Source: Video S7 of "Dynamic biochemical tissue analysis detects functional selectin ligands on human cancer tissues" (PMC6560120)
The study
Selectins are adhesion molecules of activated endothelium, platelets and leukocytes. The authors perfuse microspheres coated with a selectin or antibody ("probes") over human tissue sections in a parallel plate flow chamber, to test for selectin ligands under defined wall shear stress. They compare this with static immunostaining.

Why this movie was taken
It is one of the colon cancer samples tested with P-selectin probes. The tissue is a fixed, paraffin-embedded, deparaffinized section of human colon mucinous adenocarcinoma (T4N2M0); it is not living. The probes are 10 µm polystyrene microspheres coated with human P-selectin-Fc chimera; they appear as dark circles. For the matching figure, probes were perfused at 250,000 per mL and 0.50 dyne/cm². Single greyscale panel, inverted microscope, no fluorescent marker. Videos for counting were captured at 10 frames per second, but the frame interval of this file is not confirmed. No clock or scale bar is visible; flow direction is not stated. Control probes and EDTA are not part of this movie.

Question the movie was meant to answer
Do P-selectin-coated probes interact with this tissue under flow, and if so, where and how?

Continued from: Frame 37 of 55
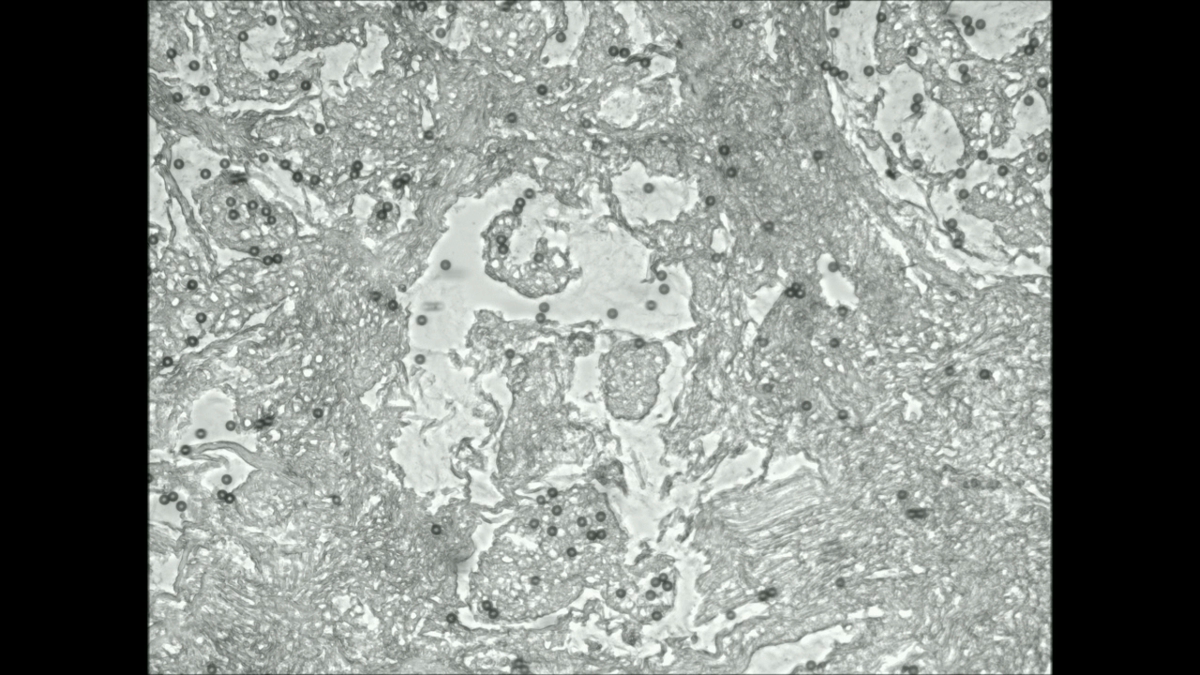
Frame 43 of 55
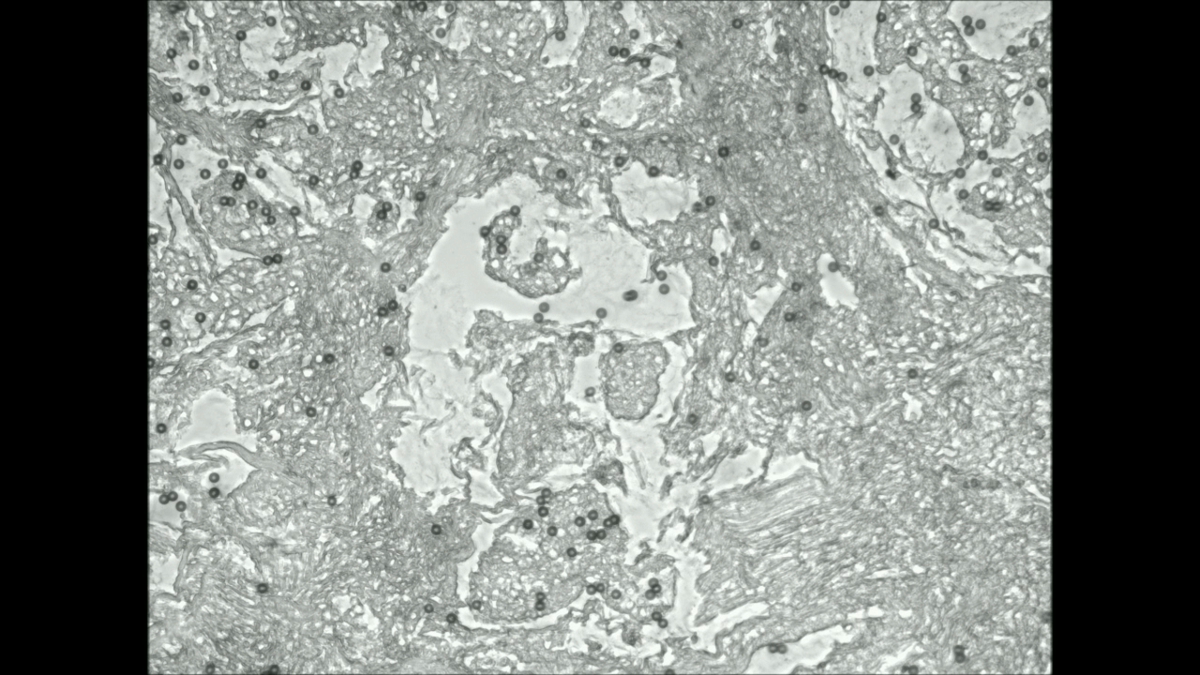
The tumour is still separating probes by local contact strength, and the lower epithelial nest keeps more probes than the island, the oval nest or the strip. A doublet approaches over stroma and pale space at about five and a half diameters per frame, then brakes to roughly three as it meets the nest's upstream margin; one frame cannot show whether it has stopped. On the nest, several residents hold while others advance only about half to one and a half diameters in six frames, as expected if P-selectin bonds break and re-form in turn.

The small nest just upstream loses and regains probes. Two of its residents let go together with no visible collision, cross it at about two to three diameters per frame, and stop again at its downstream edge about six diameters on, where new bonds or the tissue margin could hold them.

The oval nest again lets probes pass: one crosses at nearly three diameters per frame, another along its top at four. The island's three residents hold.

Non-epithelial contacts also slow probes. A doublet moves about two diameters per frame over tissue beside the large space, then about four inside it. Within that space, one probe holds for three frames and then inches forward, while another passes at about five, so adhesion or friction there is also local.

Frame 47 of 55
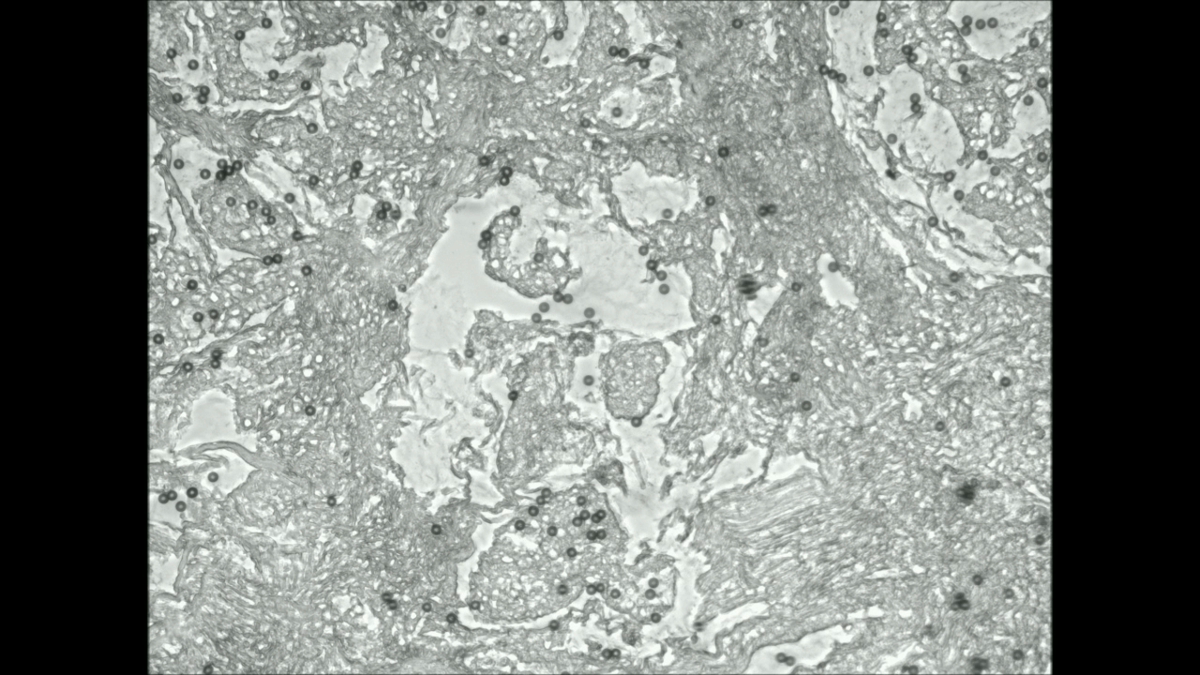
The tumour is giving different outcomes to probes arriving at the same structures, as expected if reachable P-selectin ligand is patchy and each tether depends on chance. At the oval nest, one probe crosses the middle at a steady three and a half diameters per frame, while another brakes along the lower margin to less than half a diameter. The strip downstream repeats this: one probe crosses its upper part undelayed, and another nearly stops at its downstream edge.

A doublet in the large space travels about three diameters per frame, then halts within a frame at the island's lower upstream margin, consistent with rapid bond build-up, though a raised tissue edge could also stop it. The island still loses probes: one leaves its downstream edge, and the pair behind it slips over a diameter into that place.

The doublet that was braking at the lower nest has probably stayed there, creeping just over a diameter, although another probe passes that nest's upper part at three to three and a half diameters per frame.

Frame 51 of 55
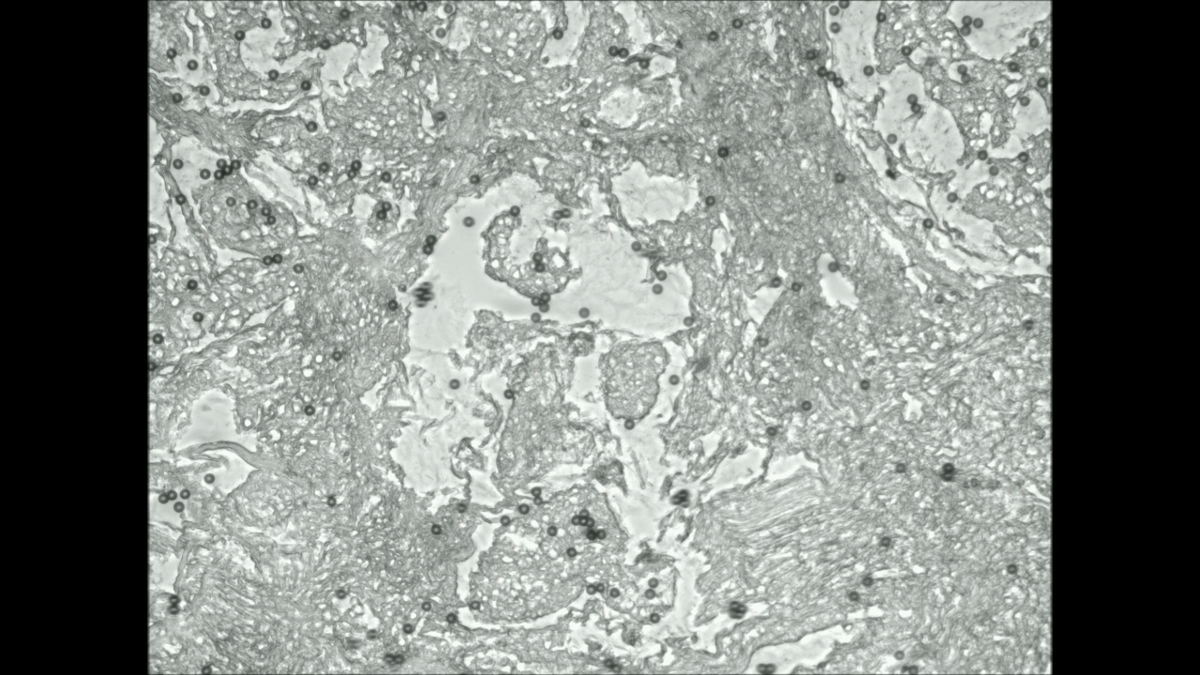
P-selectin contacts along the oval nest and the strip beside it now last several frames, yet passing probes still escape them. The probe at the oval nest's lower margin slips about half a diameter, then holds for three frames. The one at the strip's downstream edge inches forward by less than half, while another crosses that strip at a steady 3.3 diameters per frame, consistent with patchy ligand.

The island's doublet gives way again: it slides and pivots downstream until it packs against a probe held at the large space's lower border, so obstruction probably helps retain it. The pair at the downstream edge detaches and tumbles away slowly, while a single probe skims the upper island at five diameters per frame.

A defocused clump passes over held probes at the large space's upstream border at about eight diameters per frame without dislodging them, probably too high to collide. Another probe stops at that border outside the nests, so arrest remains ambiguous. On the lower nest most hold, and a few creep along its upper edge.

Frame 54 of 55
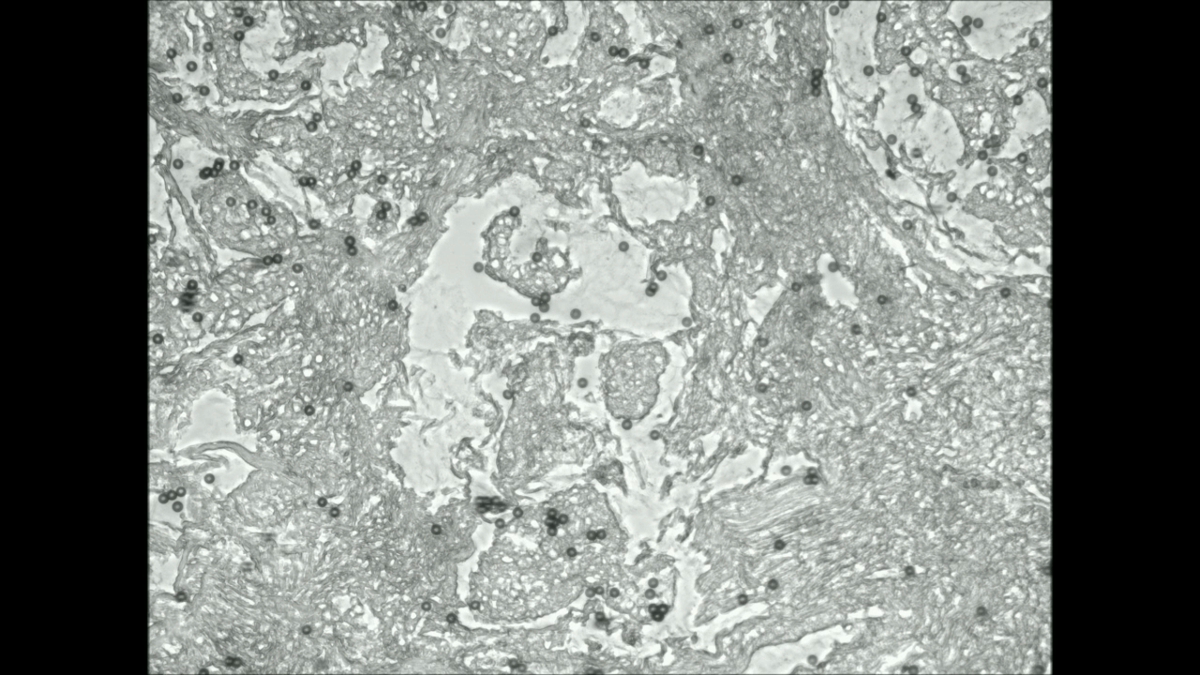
P-selectin probes on this tumour can escape and then be slowed again. One leaves its held neighbour on the island, crosses it at about two and a half diameters per frame, then brakes to under one at the downstream edge, as if new bonds or tissue relief caught it. A pair crosses the upper rim at a steady four to four and a half, leaving a held probe there in place.

The lower nest shows that crowding also matters. A defocused clump passes its upper edge and slows from about seven to five diameters per frame; two creeping probes there vanish, and the clump looks longer, so it probably swept them along. Unlike the clump in my last note, this one was probably low enough to collide. Nearby, a three-probe group holds, apparently gains a fourth, then jumps over two diameters up against a long-held resident, while the two behind it stay fixed. Another clump, sharper and so nearer the surface, slows from three to two diameters per frame as it runs onto the small nest upstream, beside a held probe.

At the oval nest's margin and the adjoining strip's downstream edge, probes still hold, while another crosses the oval nest at a steady three, consistent with patchy ligand.

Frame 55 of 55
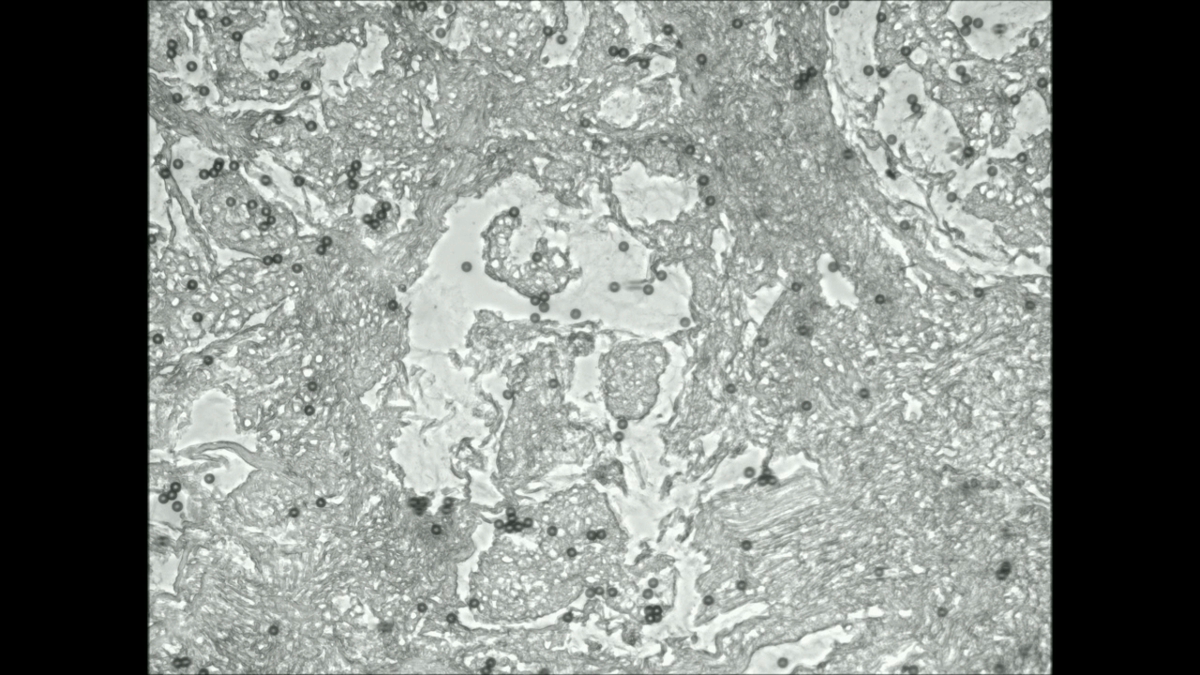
The tumour releases several P-selectin probes in this last step, and some are caught or slowed again where they meet tissue or other probes. On the lower nest, the whole four-probe group breaks loose, jumps about four diameters and packs against a probe held at the downstream edge. The resident it had pressed against does not move, so local bonds keep one probe in place while obstruction stops the others. On the small nest just upstream, the second clump nearly stops, moving less than half a diameter after slowing over three frames, as if several probes at once had gained bonds there or met a held probe. The defocused clump leaves the lower nest in two pieces, the larger moving about seven diameters.

The island's braked probe drifts just over one diameter into the space, while its other residents hold. The oval nest's margin probe slips half a diameter as another passes below at about three and a half.

Overall, the tumour supports slowing, stop-and-go travel and reversible arrest under flow, with long holds on the lower nest and on the nest at the far downstream side, and turnover on the island. This fits patchy P-selectin ligand, but arrests in stroma and pale space mean that only the control and EDTA experiments could show specificity.

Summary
This fixed mucinous carcinoma cannot respond, but glycans that survived processing could still bind P-selectin, whose short-lived bonds allow tethering, rolling and release under flow. Across 55 frames (about 5 s only if played at the unconfirmed 10 per second), moving probes typically travel 3.5 diameters per frame, while at any moment more than half of the tracked probes barely move. About 40 probes hold one place in every frame: four on the lower epithelial nest, three on a nest at the far downstream side, and the others scattered over other tumour tissue, pale spaces and their edges, and stroma. On the lower nest, neighbours creep along its upper edge. The island brakes arrivals (frame 15), but its starting residents have left by the end. The oval nest slows or briefly stops some probes (frames 11–18, 47–54) and lets others pass undelayed. Collisions and crowding also move and retain probes (frames 29, 54, 55). Epithelium is therefore not the only source of retention.

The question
Partly. P-selectin probes do interact with this section: they brake on reaching epithelium (frames 7, 11, 15), creep or move stop-and-go (7, 23, 25), arrest firmly on the lower nest (1–55) and let go again (18, 37, 43, 55). This fits rolling and reversible adhesion through patchy ligand, although translation alone cannot distinguish rolling from sliding. The movie does not show that the bonds are P-selectin-specific, because probes also arrest in stroma and pale space and surface relief or other probes stop some. Companion movies of a signet ring cell carcinoma show what such controls can reveal: in the one that behaves as the EDTA test, probes that hold for ten frames or more fall from about 40 to about 5, and in the one that behaves as the IgG control, no more than three do. The supplement's two lists disagree on which file is which, and that is a different tumour; the same tests on this section would be needed.

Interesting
First, neighbouring nests differ in dwell: the lower nest keeps four probes in place throughout, the island turns over, and many probes cross the oval nest freely. This could reflect different ligand density or glycosylation between tumour nests. The difference is fairly clear, its cause uncertain. Map dwell times, then stain the same section for sialyl Lewis glycans and mucin scaffolds; test sialidase and EDTA.

Second, a probe in the large space barely moves until about frame 31, then creeps: it lies about three diameters downstream by frame 47 and nearly five by frame 55, while others pass it at three to five per frame. Residual mucin might form a weak adhesive or viscous layer. The motion is clear; confidence in the cause is low, and nonspecific sticking is equally possible. Stain for MUC2 and Alcian blue, and compare control probes before and after mucin-degrading protease.

Third, collisions appear to dislodge held probes (frames 29, 54), whereas held probes stop others (51, 55); yet two probes on a small nest let go with no visible collision and stopped again about six diameters on (frames 38–42). Clustering could therefore distort counts of adhesion. Confidence is moderate. Lower the probe concentration, break up clumps and track the probes at a higher frame rate.

